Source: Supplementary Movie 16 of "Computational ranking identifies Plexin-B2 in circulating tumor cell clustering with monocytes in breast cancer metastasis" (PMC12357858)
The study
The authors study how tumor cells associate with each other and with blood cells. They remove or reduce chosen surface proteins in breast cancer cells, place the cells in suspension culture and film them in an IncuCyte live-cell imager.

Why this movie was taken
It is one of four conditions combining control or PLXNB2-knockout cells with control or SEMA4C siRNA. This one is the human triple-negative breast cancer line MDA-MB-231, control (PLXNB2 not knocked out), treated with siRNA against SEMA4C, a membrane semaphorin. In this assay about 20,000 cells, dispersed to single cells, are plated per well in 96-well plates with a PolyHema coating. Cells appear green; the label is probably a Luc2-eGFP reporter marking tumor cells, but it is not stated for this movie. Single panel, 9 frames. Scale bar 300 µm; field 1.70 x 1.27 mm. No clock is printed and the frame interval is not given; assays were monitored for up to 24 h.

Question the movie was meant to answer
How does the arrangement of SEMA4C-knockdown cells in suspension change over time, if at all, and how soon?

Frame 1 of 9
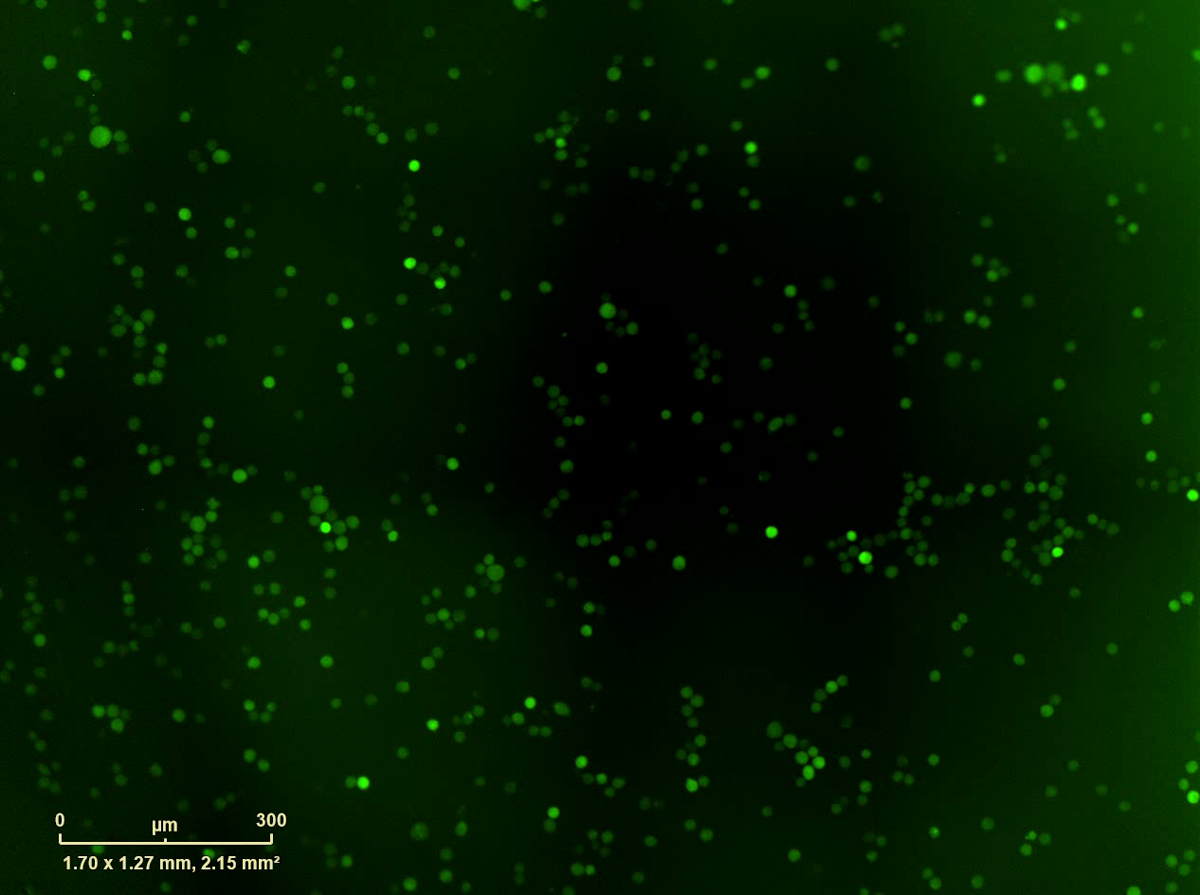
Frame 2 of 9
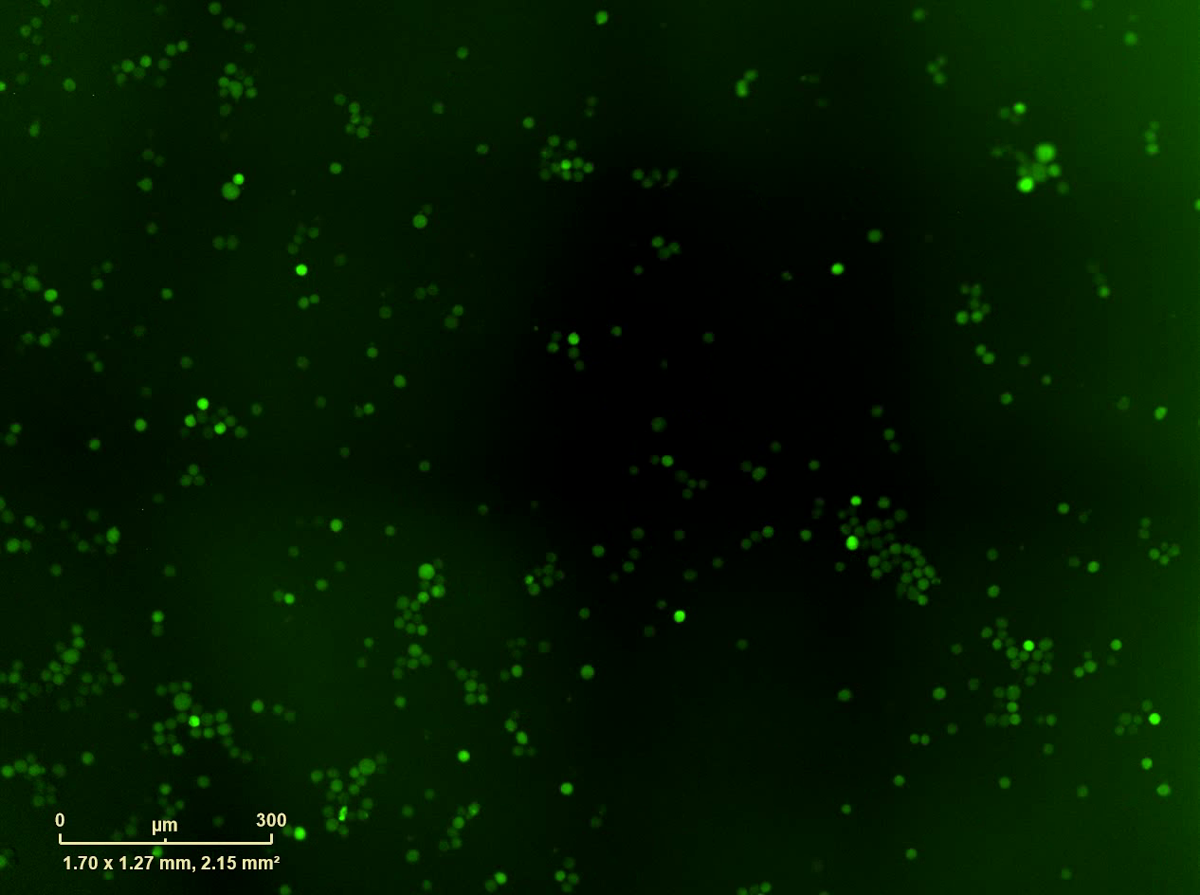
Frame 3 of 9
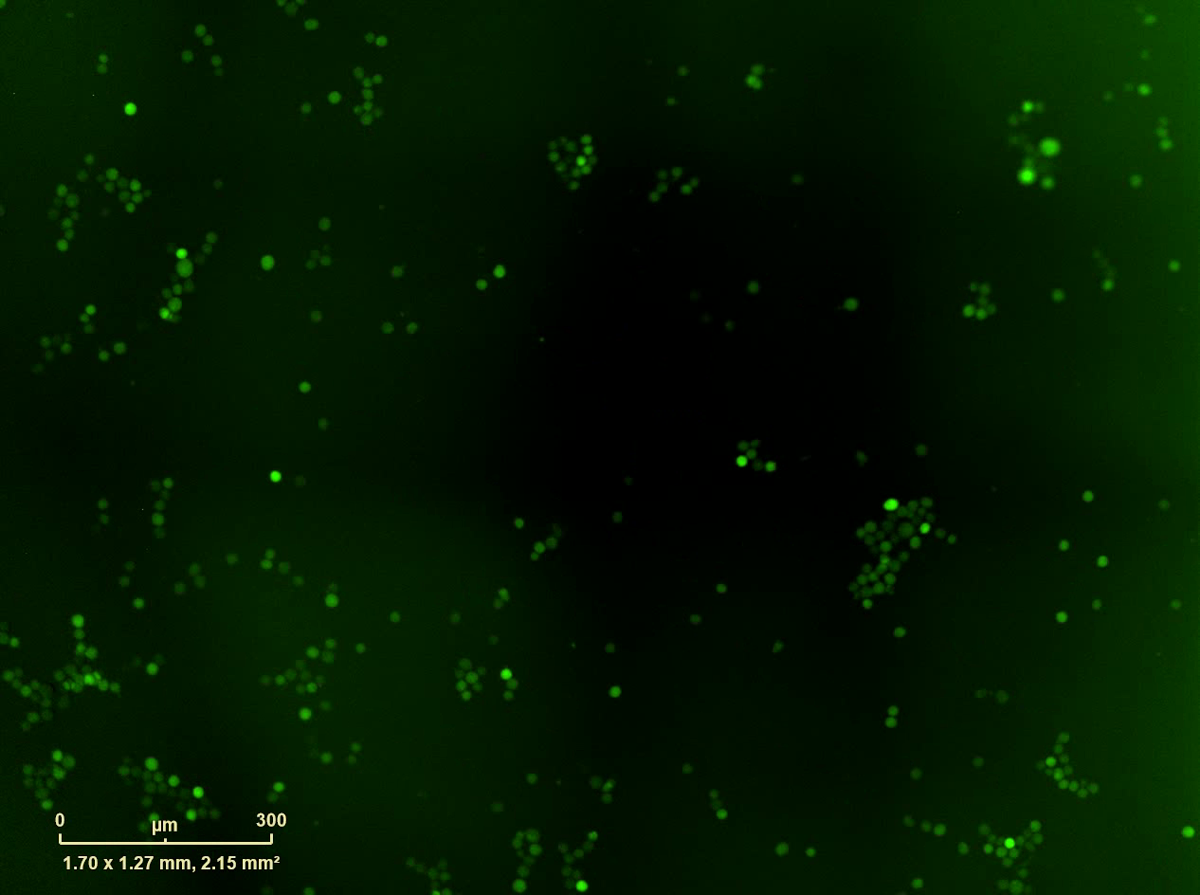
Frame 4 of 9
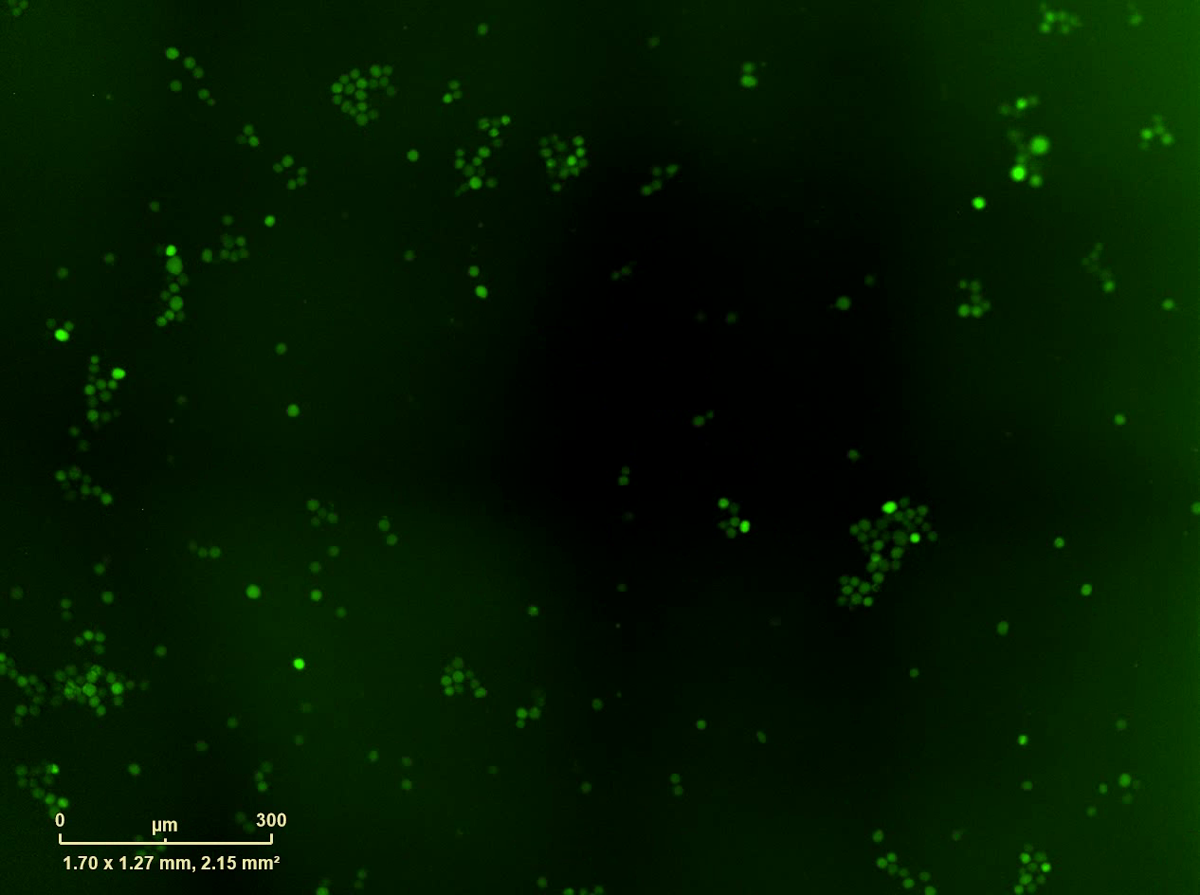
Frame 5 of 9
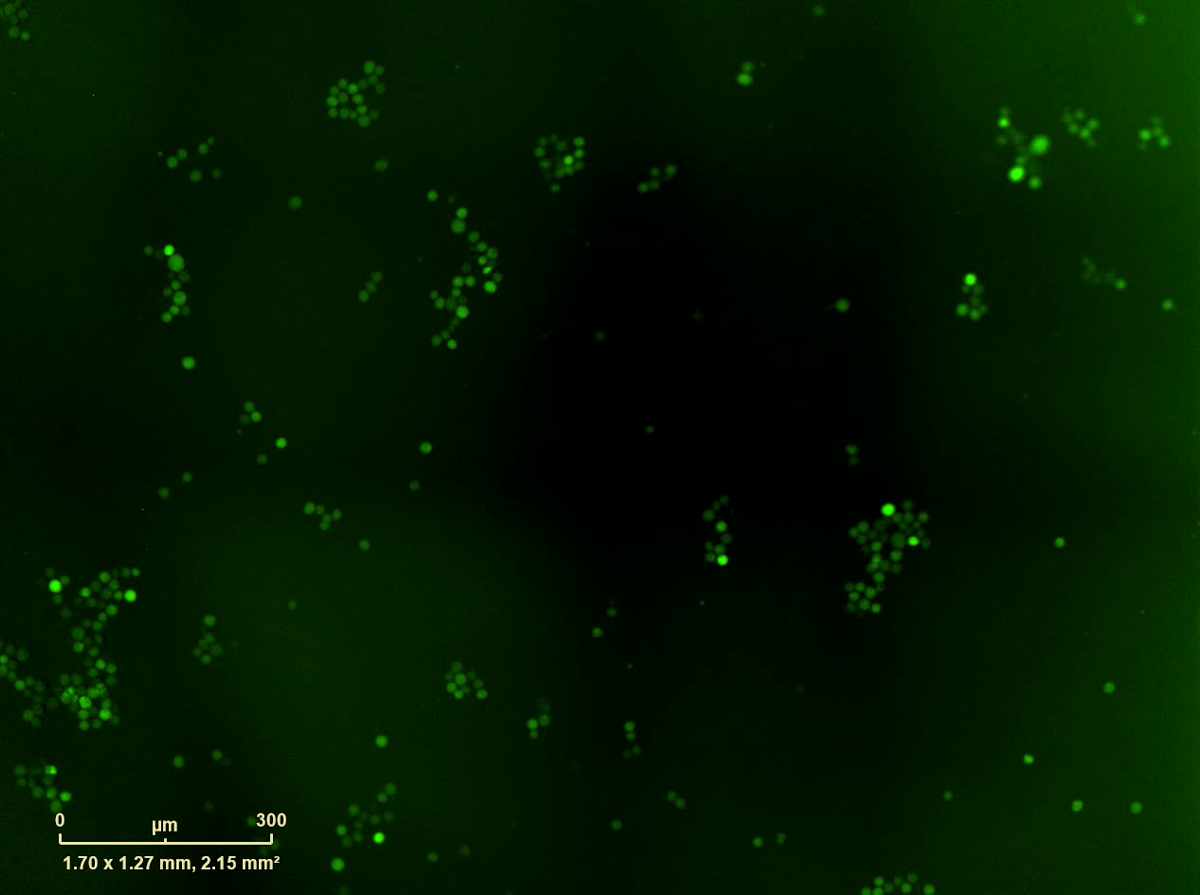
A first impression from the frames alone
SEMA4C knockdown gives a partial clustering phenotype, unlike loss of its receptor. Seen here: by approximate counts from earlier notes, singles fall from about 47% to 12%, and cells in groups of ten or more rise from about 3% to 40%. In the companion movies, control cells reach about 80% in such groups, and PLXNB2-knockout cells no more than 7%. Inference: PLXNB2 may support clustering through residual SEMA4C, another partner, or a function that does not need this ligand. The control field began with nearly twice as many cells, so density could explain part of the gap from control. It does not easily explain the gap from the knockout, because one knockout field began with more cells than this one.

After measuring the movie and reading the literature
Partial clustering is real, but knockout wells stood still
Breast cancer cells with the surface signal SEMA4C reduced still gather into some large groups, as the paper's own graph shows, but the receptor-knockout cells they are compared with mostly stayed in place during their films, so these films cannot show that the receptor works without this signal.

Tests that would settle the interpretation (matched density with equal mixing, and a replicate test of knockdown against knockout) could not be run on these files.

Cells with SEMA4C knocked down do cluster partially. From frame 1 to 8 singles fell from 48% to 12% and cells in groups of ten or more rose from 2% to 29%. Control reached 72%, the two companion knockouts 3-4%. The order holds at linking radii of 22-28 µm, but there is one field per condition and the 29% rests on five groups (interval 8-48%).

The proposed inference is that the receptor acts beyond this ligand. The films do not carry it. Between frames 3 and 4, isolated singles were refound in place in 184 of 245 and 98 of 138 cases in the two Fig. 4f knockout wells, against 7 of 108 in the knockdown and 18 of 111 in control. Cells that stay put can meet only near neighbours; that this limits group size is inferred, and its cause is untested. Stillness was not seen in the third knockout movie (Fig. 3j): 9 of 191 refound, and 36% in large groups at frame 6 against 8% in its own control.

Several measurements go the other way. Replicated curves in Fig. 4g also place knockdown above knockout, and Fig. 3k and S6b show knockout far below control. At equal local cell number the mobile Fig. 3j knockout (11-20%) lies below the knockdown (21-46%), though in a different experiment whose control is lower still (4-6%). Larger groups in control wells are also still at frames 5-6, and knockout singles did move at first.

Density, 527 against 943 starting cells, may contribute to the gap from control: sparse halves overlap, but windows of equal local number still favour control, 42% against 21%.

The source paper plots the finding: in Fig. 4g knockdown ends near 9 against 19 for control and 6-7 for knockouts, x10^3 µm2 by eye. The text calls this mimicry. Blots show SEMA4C strongly reduced and Plexin-B2 retained. The nearest mechanism paper, PMC1215486, already shows homophilic Plexin-B2 aggregation; ligand-independent function is raised in PMC8517024 and PMC7846610.

Verdict: a real, already plotted partial phenotype. Plexin-B2 acting beyond SEMA4C remains open, and these movies do not show it.

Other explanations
1. Plexin-B2 supports clustering without SEMA4C (homophilic, other semaphorins, signalling). For: receptor retained in si4C cells, full-length band stronger by eye (Fig. 4e); Fig. 4g mean above KO; Plexin-B2 homophilic aggregation known (PMC1215486). Against: still KO wells; no Con+si4C versus KO test quoted. As what the movies show, about 0.15; as biology, open.

2. Residual SEMA4C. For: siRNA is partial and transient (established knowledge). Against: band nearly gone in Fig. 4d, strongly reduced in 4e. About 0.25 as a contributor.

3. Density alone explains knockdown versus control. For: 527 against 943 cells at start; in sparse left halves, frames 3-8, control 7-33% overlaps knockdown halves 0-44%. Against: at equal local number control is higher, 42% (5 windows) against 21% (20 windows) at 20-39 cells, and 57% (1) against 46% (4) at 40-59; replicated difference in Fig. 4g. Windows are few and not independent. About 0.3 as main cause.

4. True loss of adhesion in knockout with stillness as a consequence or a genotype effect on substrate sticking. For: Fig. 3k, S6b. Against: single cells, not only groups, are still; Fig. 3j knockout is mobile; S6e reports migration and invasion not significantly changed, though that assay is not drift in suspension. About 0.3.

5. Counting artefact. Order survives radii 22-28 µm; piled, blurred knockout cells may be undercounted. Below 0.1 as a full explanation.

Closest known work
PMC12357858 (source, opened): nearest; same cells, conditions and ordering, plotted in Fig. 4g; worded as mimicry. Nothing new is left of the ordering; what it does not discuss in the passages read is the still knockout wells.
PMC1215486 (opened): Plexin-B2 in NIH-3T3 moderately enhances aggregation by homophilic trans-interaction (64% against 52% fall in particle number at 80 min). Same: suspension aggregation without added semaphorin. Differs: overexpression, fibroblasts, no SEMA4C knockdown.
PMC8517024 (opened): hESC; ligand-independent function or homotypic adhesion 'remains a possibility'. Differs: stem-cell colonies.
PMC7846610 (opened): glioblastoma; ectodomain-deleted Plexin-B2 rescues dispersion, taken as possible semaphorin-independent function. Differs: Plexin-B2 lowers adhesiveness there.
PMC4466685 (abstract only): Sema4C activates Plexin-B2 in glioma invasion.
PMC7847029 (abstract only): mitotic arrest affects breast tumour cell clustering, imaged live; no plexin.

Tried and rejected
Threshold and linking-radius artefact: rejected for 22-28 µm, not at 18 µm. Random-placement null: rejected. Duplicate last frame: found and excluded. Thinning the control to 56%: 10% if relinked, 60% if membership is kept; too assumption-dependent. Density matching by halves (overlap) and by windows (control higher) disagree. First version of a check stopped early; its last part was rerun in a check. Block matching could be biased by cluster deformation, so transport was rechecked on isolated single cells with a shifted-position chance level: same conclusion. It validates itself by losing matches at the rigid 70 µm shift. My earlier wording that knockout cells never move was too strong: at frame 1 to 2 most were not refound in place.

